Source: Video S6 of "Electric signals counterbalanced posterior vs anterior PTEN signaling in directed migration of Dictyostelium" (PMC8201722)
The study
The authors put developed (starved and cAMP-pulsed) Dictyostelium cells in a chamber, apply a direct-current electric field (EF), and use fluorescent reporters and mutants to test what PTEN, myosin II, PIP3 and actin do in the response.

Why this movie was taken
It belongs to a set on PTEN and actin, with companion movies of EF alone and EF with latrunculin A (LatA), a drug that blocks actin polymerisation. Here LatA is washed out. Cells express human PTEN-GFP, shown in greyscale (brighter means more PTEN-GFP); PTEN is a phosphatase that removes PIP3. Single panel. Late frames are labelled "LatA washout", with an EF arrow from + (anode, left) to - (cathode, right); the first usable frame has neither label, so its exact condition is uncertain. The methods give 20 s per frame; the printed clock reads 40 s at the start and 800 s at the end. Field strength, host strain and scale are not stated for this movie.

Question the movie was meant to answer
In an electric field, where in the cell is PTEN-GFP after LatA is washed out, and does its distribution or the cells' shape change over time?

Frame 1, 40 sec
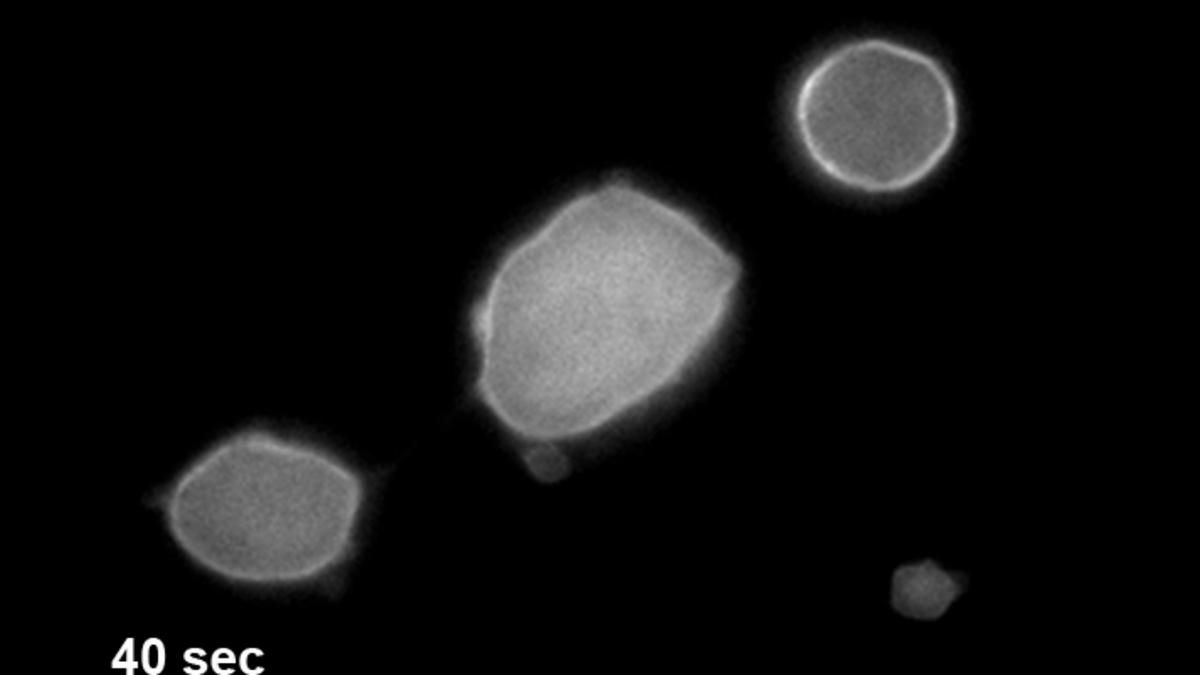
Developed Dictyostelium cells are amoebae that normally polarise and crawl, and in an electric field they usually migrate toward the cathode. In migrating cells, PI3K makes PIP3 at the front, where branched actin drives protrusion. PTEN cycles between cytosol and membrane, removes PIP3 along the sides and rear, and helps keep the front confined, while myosin II contracts the rear. Latrunculin A sequesters actin monomers, so cells lose protrusions and tend to round up; washing it out should let filaments reassemble. The experiment asks whether human PTEN-GFP then takes up a polarised distribution in the field, and whether shape recovers with it.

At 40 s none of the three larger cells shows a clear front or rear. PTEN-GFP lines essentially the whole periphery, with a substantial cytosolic pool. The round cell has the sharpest rim, nearly continuous, with no convincing cap on one side. The largest cell is brighter inside, so its rim stands out less, perhaps because of higher expression or thickness. It and the cell toward the anode are angular with small, dim projections, so they are not fully rounded; these could be residual adhesions or early protrusions. The small, faint body is probably a fragment or a small cell. The rounded, unpolarised state fits low actin activity, but this frame carries no washout or field label, so I cannot assign its condition.

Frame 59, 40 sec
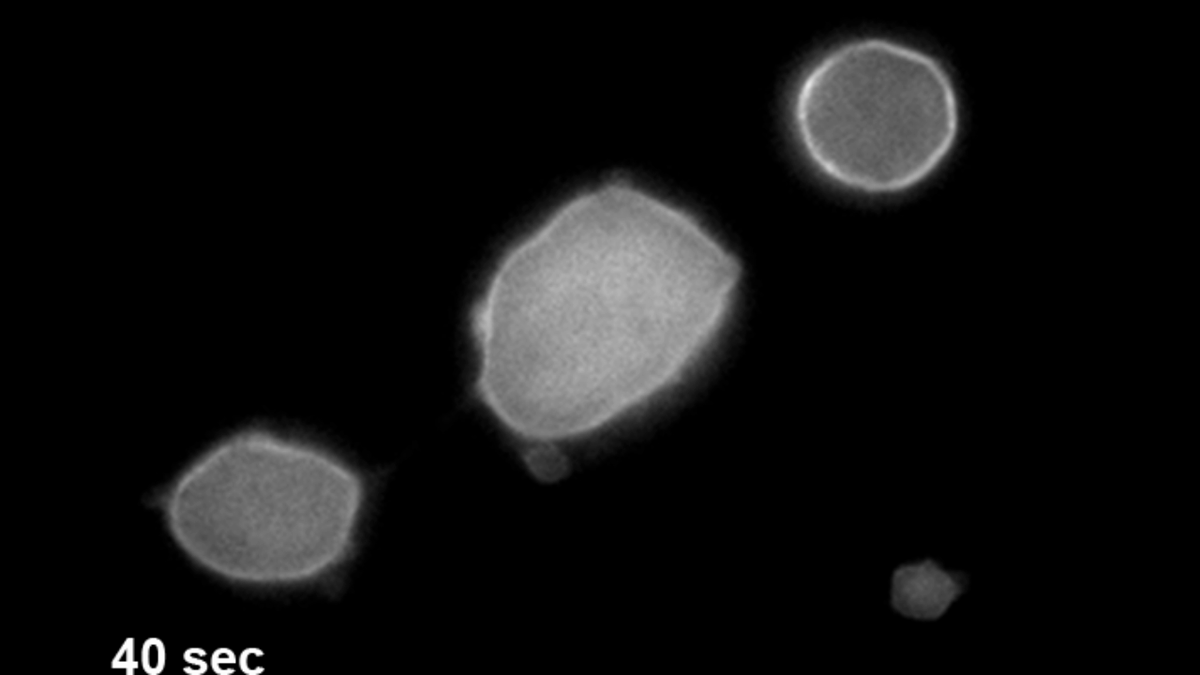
The cells have not advanced in time: the clock stays at 40 s and every outline and PTEN-GFP rim is unchanged, so this stillness is a held image and says nothing about how stable PTEN or cell shape is.

The "LatA washout" and field labels now flash over the same held image, so the 40 s state can be assigned to washout, with the anode toward the angular cell and the cathode toward the round one. How long after washout or field onset this is remains unknown.

Along that axis, PTEN-GFP still lines both the anode- and cathode-facing membrane, with no gap on the cathode side. Two slight biases deserve watching: the round cell's rim is about 15% brighter on its anode half, and the largest cell has one small bright spot, perhaps a fold or local patch, on its anode-facing edge. In other work PTEN reaches the membrane largely by binding PIP2 (PMC3199247), which would explain a rim persisting while actin is still recovering; cells in the companion LatA movie also keep rims all round. This is the baseline for judging any later polarity.

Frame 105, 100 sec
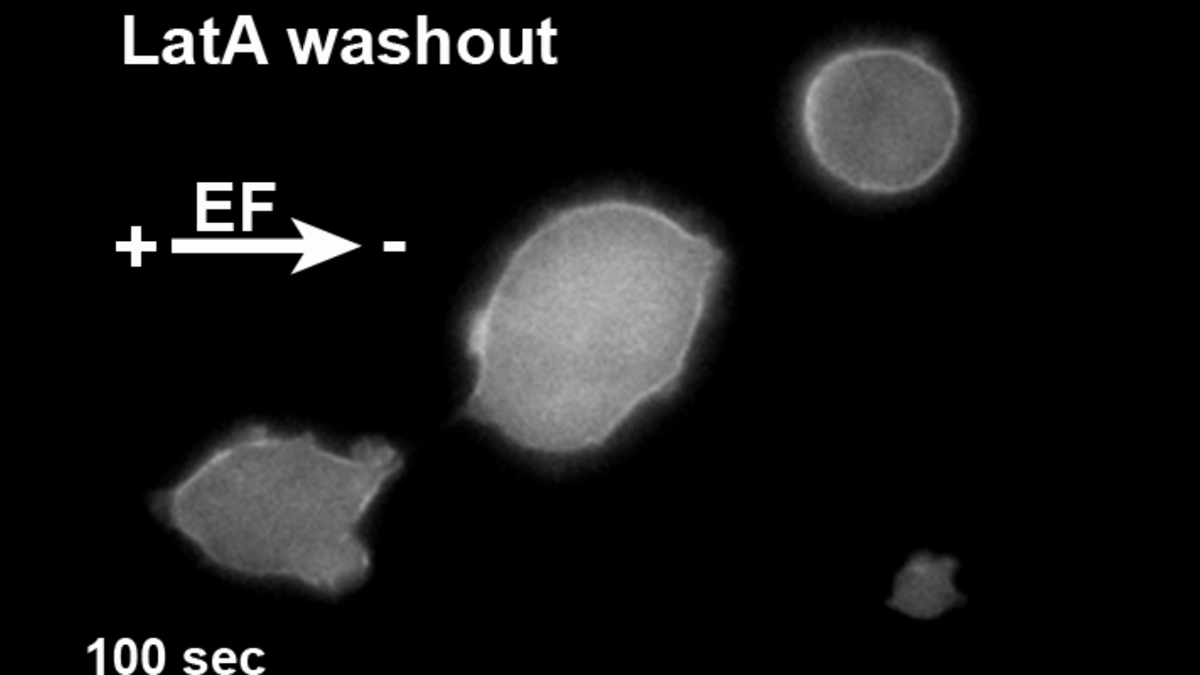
Actin-driven protrusion appears to be restarting, unevenly between cells. The cell nearest the anode shows small, dim extensions at its two cathode-side corners by 60 s, and by 100 s these have grown into lobes with an indented membrane between them. Reassembling actin probably pushes them out, although actin is not labelled. The cathode-facing bias fits a field response, but both lobes grow from pre-existing projections, one along a faint thread toward the largest cell, so one cell cannot settle it.

In this cell PTEN-GFP still marks the anode-side flank and the indentation, while the lobe edges have a patchier rim. Thin, ruffled edges can look dim, so this alone does not show PTEN leaving new fronts.

The round cell stays round, but its membrane PTEN-GFP is already becoming lopsided: the rim dims far more toward the cathode than toward the anode, so the anode half is about 1.3 times brighter by 60-100 s. Its cytosolic signal barely changes, which argues against bleaching and for partial release of PTEN from the cathode-facing membrane. The largest cell only remodels its outline, keeping its bright anode-side spot and a rim all round. The small body sprouts projections, so it is motile rather than inert debris.

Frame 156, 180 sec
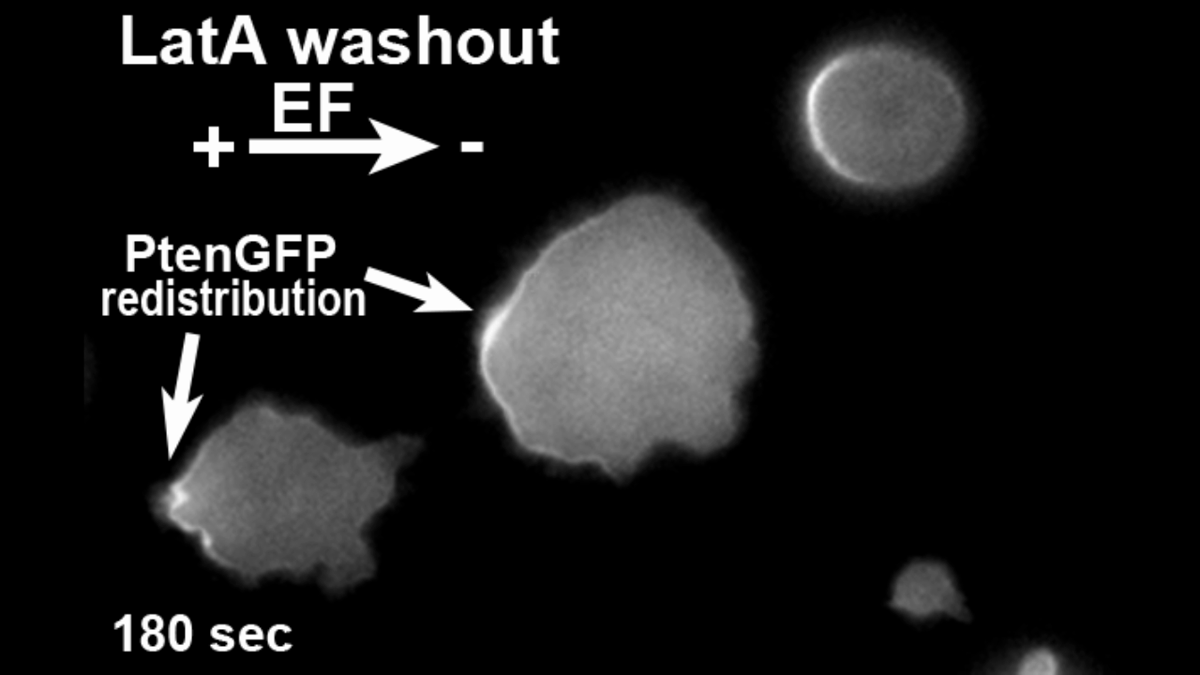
PTEN-GFP has abruptly become polarised along the field. At 160 s the largest cell and the cell nearest the anode still carry only weak rims with no broad anode-side cap; one frame later, at 180 s, all three larger cells concentrate PTEN-GFP on the anode-facing membrane while the cathode-facing edge falls to about the cytosolic level. In the round cell this deepens an existing bias, from about 1.2-1.5 to over 2 times brighter on the anode half. A switch within 20 s suits exchange between membrane and cytosol, sharpened by feedback: in other work PIP3 suppresses stable PTEN binding (PMC6203803), so PTEN is probably lost where PIP3 rises toward the cathode and retained at the new rear.

Cells recovering from latrunculin can also recruit PTEN to one side spontaneously, in step with actin patterns (PMC3199247). Three cells switching together with the same orientation favours a shared cue, probably the field, over independent fluctuations.

The round cell forms its smooth crescent with no obvious front, so PTEN asymmetry does not require an elongated shape, though recovering cortical actin could contribute. In the largest cell the cap forms around the earlier bright spot. In the cell nearest the anode, membrane folding may exaggerate the bright tip.

The largest cell has broadened and ruffled toward the cathode, consistent with actin-driven protrusion opposite PTEN. The small body shows no clear crescent.

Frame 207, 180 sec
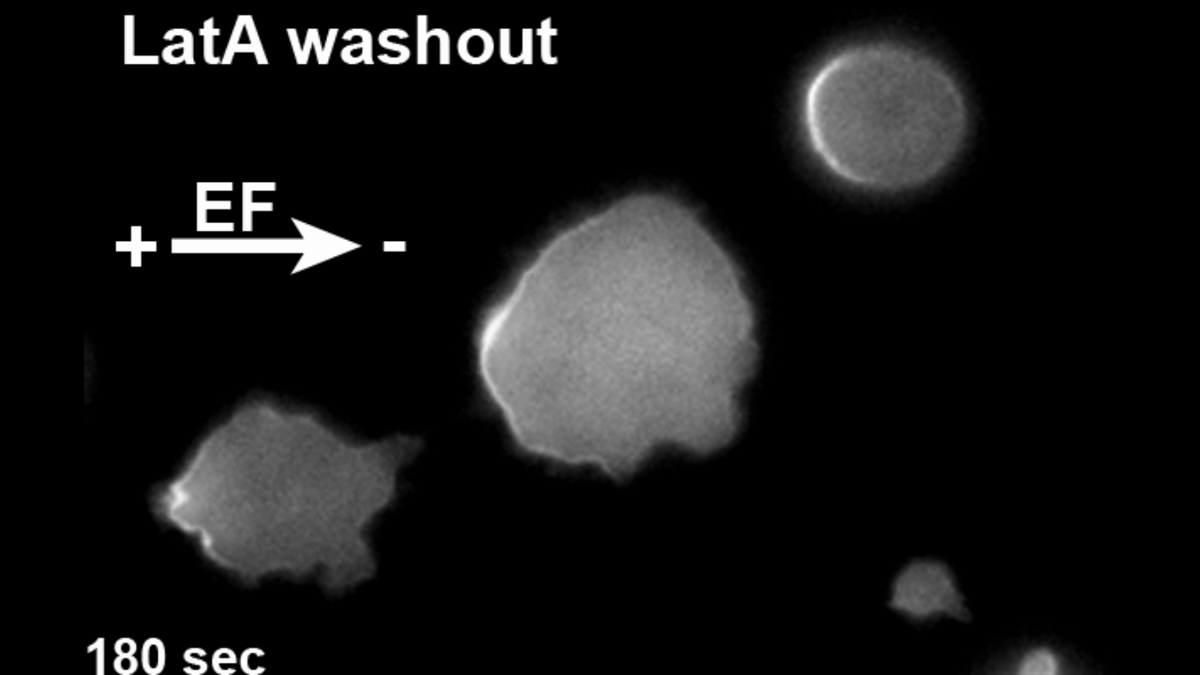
The cells have not advanced in time: the movie holds the 180 s state, and every outline and PTEN-GFP crescent is unchanged, so this cannot show whether the new polarity is stable. The authors' markers pick out the anode-side PTEN-GFP in the largest cell and the cell nearest the anode; the round cell shows the same bias unmarked.

The held view does refine one point. In the round cell PTEN-GFP fades gradually around the flanks, and at the cathode pole it falls to about the level of the cytosol, with only traces of a rim beside it, so the membrane pool is graded around the cortex but close to empty at the cathode end. That would suit a shifted balance between PTEN binding and release around the cortex, with a cytosolic pool still available, though neither exchange nor PIP3 is measured here. Persistence of the crescents while protrusions keep changing would argue for a sustained field response over a passing fluctuation.

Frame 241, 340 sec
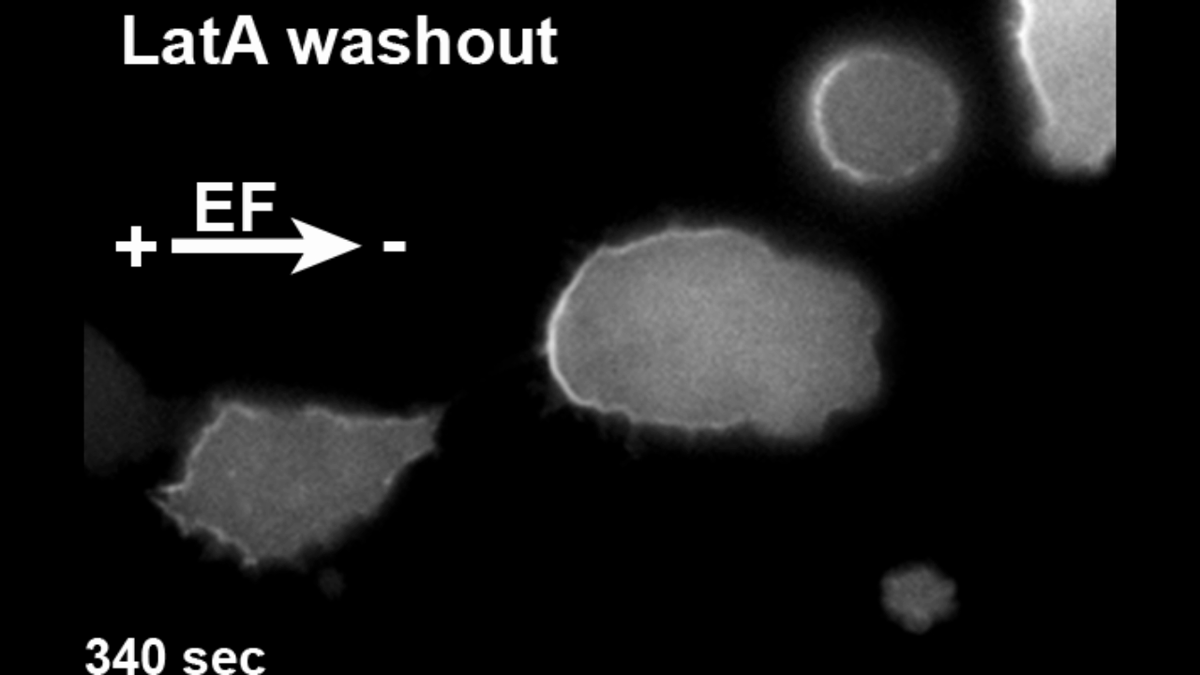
The largest cell has turned its PTEN polarity into migration toward the cathode. Its front advances first while the anode-side end nearly stays put until about 260 s; the rear cap meanwhile bunches and breaks into bright puncta, then the rear pulls forward and by 340 s is smooth and rounded, trailing fine threads that are probably retraction fibres. PTEN-GFP persists at this rear and extends along both flanks but is nearly absent from the broad front, which suits PIP3 signalling and actin assembly being confined to the front. Myosin II probably drives the retraction: it is unlabelled here, but in the companion myosin II-GFP washout movie it lines the anode-facing side.

The cell nearest the anode first strengthens its polarity. Its bright tip bulges toward the anode at 220 s and flattens by 240 s into a broad PTEN-GFP cap across that end, about twice the cathode-side signal. Folding may add to this, but such breadth makes it unlikely to be the whole cause. By 260 s the cap thins to a rim that remains brighter toward the anode through 340 s. The cell withdraws its lower lobe, leaving a small fragment behind, and extends the upper one toward the cathode, but its rear hardly moves.

The round cell keeps its anode-side crescent without migrating, so PTEN asymmetry alone is insufficient for movement. A bright newcomer beside it also has PTEN-GFP along its anode-facing edge.

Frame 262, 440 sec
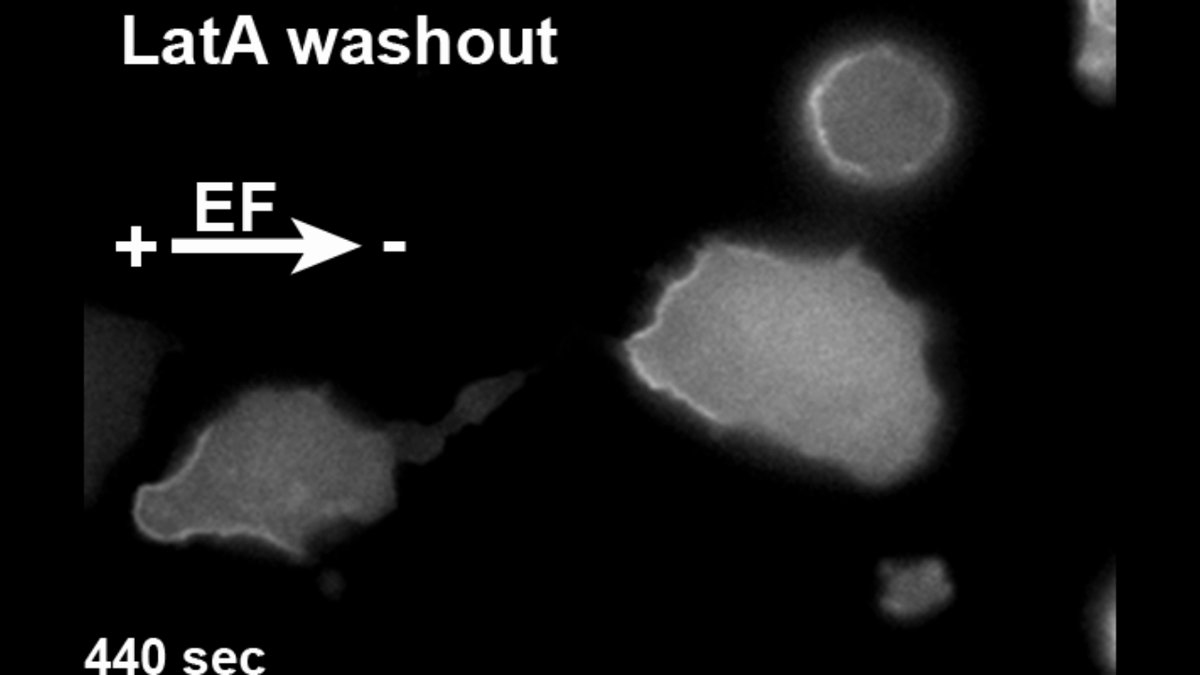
The largest cell keeps its front-rear polarity while its migration comes in bursts. Its rear and front both move toward the cathode until about 400 s, then the leading edge stalls and swings sideways while the rear only creeps. The rear changes from smooth to scalloped and pointed, with fibres at its tip, probably because lingering adhesions hold parts of it as the cortex contracts. PTEN-GFP stays on this rear and its flanks even as the front reshapes, which supports sustained polarity over a passing fluctuation.

The cell nearest the anode keeps its PTEN polarity but loses its front. At 360-400 s its anode-side rim is about 1.4-1.6 times the cathode side, yet its broad front withdraws and the body rounds up, leaving only a thin, beaded process along the thread toward the largest cell, so contact guidance may contribute. By 420 s it puts out a small lobe toward the anode; PTEN-GFP is weak on this lobe, then lines it clearly by 440 s when it has hardly lengthened, perhaps because PTEN returns as protrusion pauses.

The round cell keeps its anode-side crescent without moving, while the bright newcomer largely leaves toward the cathode.

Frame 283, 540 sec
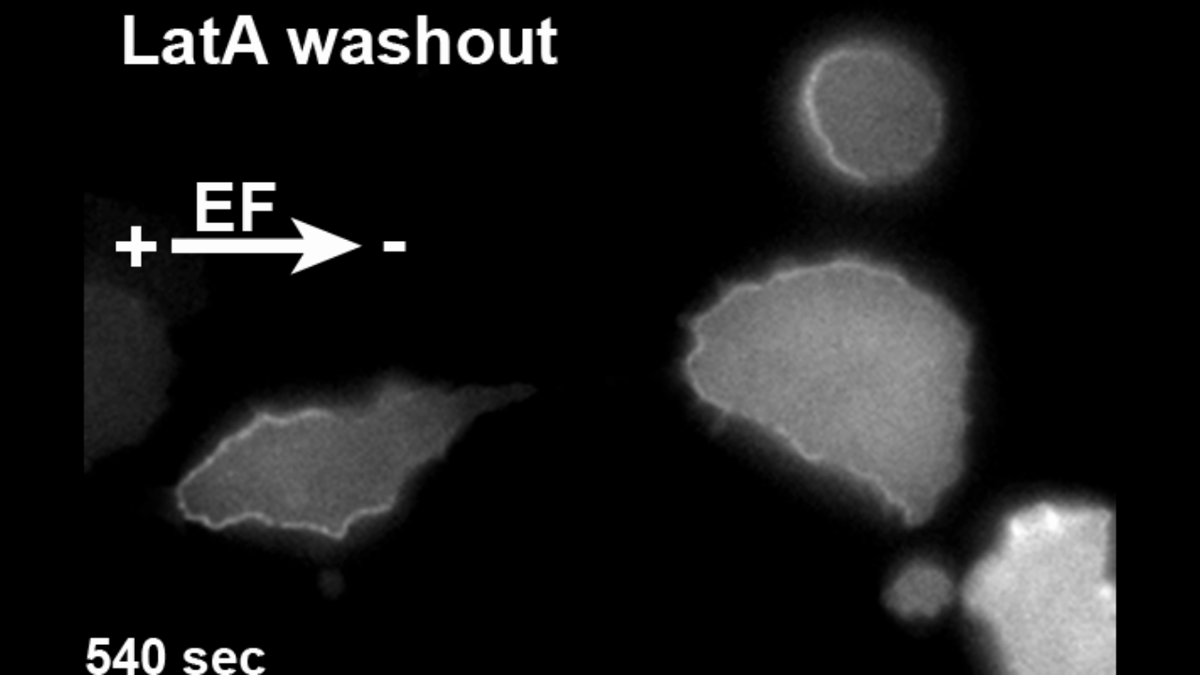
The two crawling cells keep their cathode-directed polarity, and the cell nearest the anode now corrects a wrong-way protrusion. Its anode-side lobe is still lined with PTEN-GFP at 460 s as it lengthens, then broadens at 480 s with little rim and reaches the edge of a dim neighbour. By 500 s that end has withdrawn and is lined again, and its rear then moves toward the cathode. The sequence suits PTEN leaving a vigorous protrusion and returning as it retracts, perhaps because PIP3 and actin signalling subside there, but slow extension can occur under a PTEN-lined membrane. Touching the neighbour may have helped stop it. Its cathode-side process thickens, then shortens by 520 s, leaving a tapered, PTEN-poor front.

The largest cell creeps cathodeward, its rear gaining about twice as much as its front. It extends a side lobe whose tip lacks PTEN-GFP until 520 s; by 540 s a rim runs along the lobe's anode-facing flank to its tip, while the broad front stays dim.

The round cell keeps its crescent without migrating, its anode side flattening a little. A very bright cell enters from the cathode side moving toward the anode, so field guidance is not uniform; its history and any competing cue are unknown.

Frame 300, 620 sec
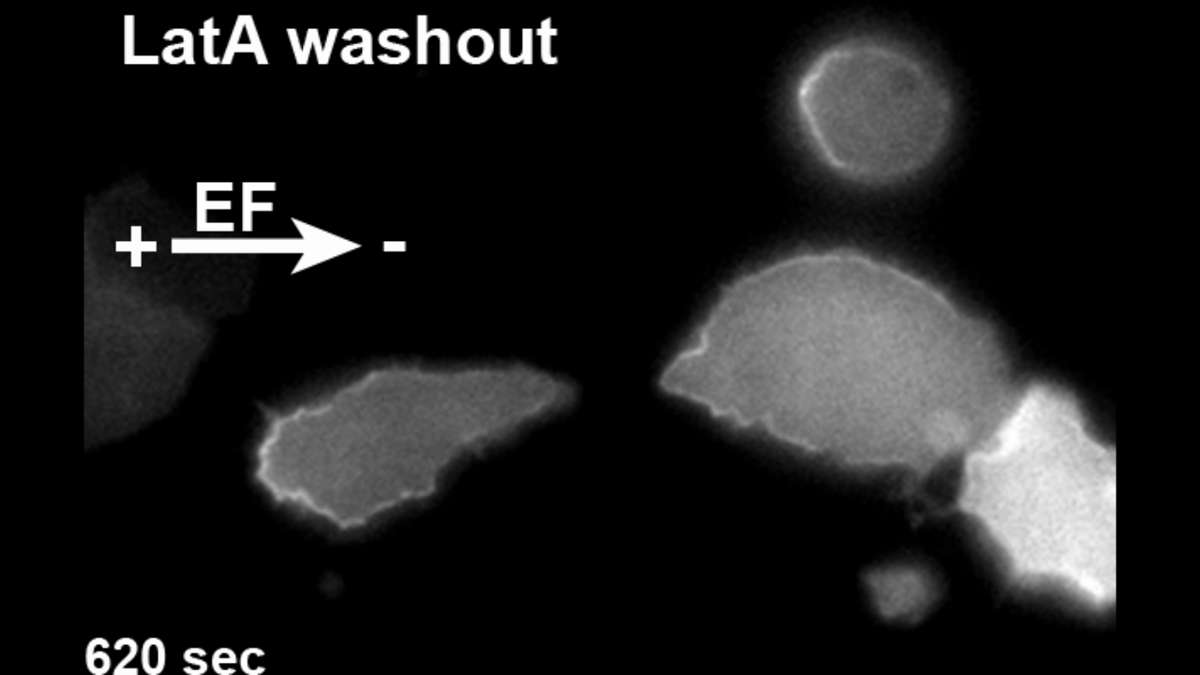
The cell nearest the anode now migrates steadily, with its PTEN-GFP-rich rear advancing cathodeward at a nearly constant pace. Its thin leading process thickens, then merges into a broad tapered front with little rim PTEN-GFP. By 620 s the rear rim is brightest, nearly twice the front signal, so polarity and movement are better aligned than before.

The largest cell is redirected by contact. Its side lobe meets the very bright cell at 560 s, is still extended at 580 s, withdraws by 600 s, and is replaced by a PTEN-poor front facing the cathode. PTEN-GFP temporarily lines more of its upper cathode-side flank. Its anode end also bulges outward: a small dim lobe appears at 580 s beyond a bright rim, most of that corner lacks a rim at 600 s, and by 620 s it has drawn out to a PTEN-lined point. PTEN therefore recovers there before the end has pulled back.

The bright cell backs off cathodeward after 600 s, leaving fine threads that are probably adhesive tethers. The bright patch in the largest cell beside the contact could be overlap or internalised material. The round cell keeps its crescent without migrating; its dark spot is probably a vacuole.

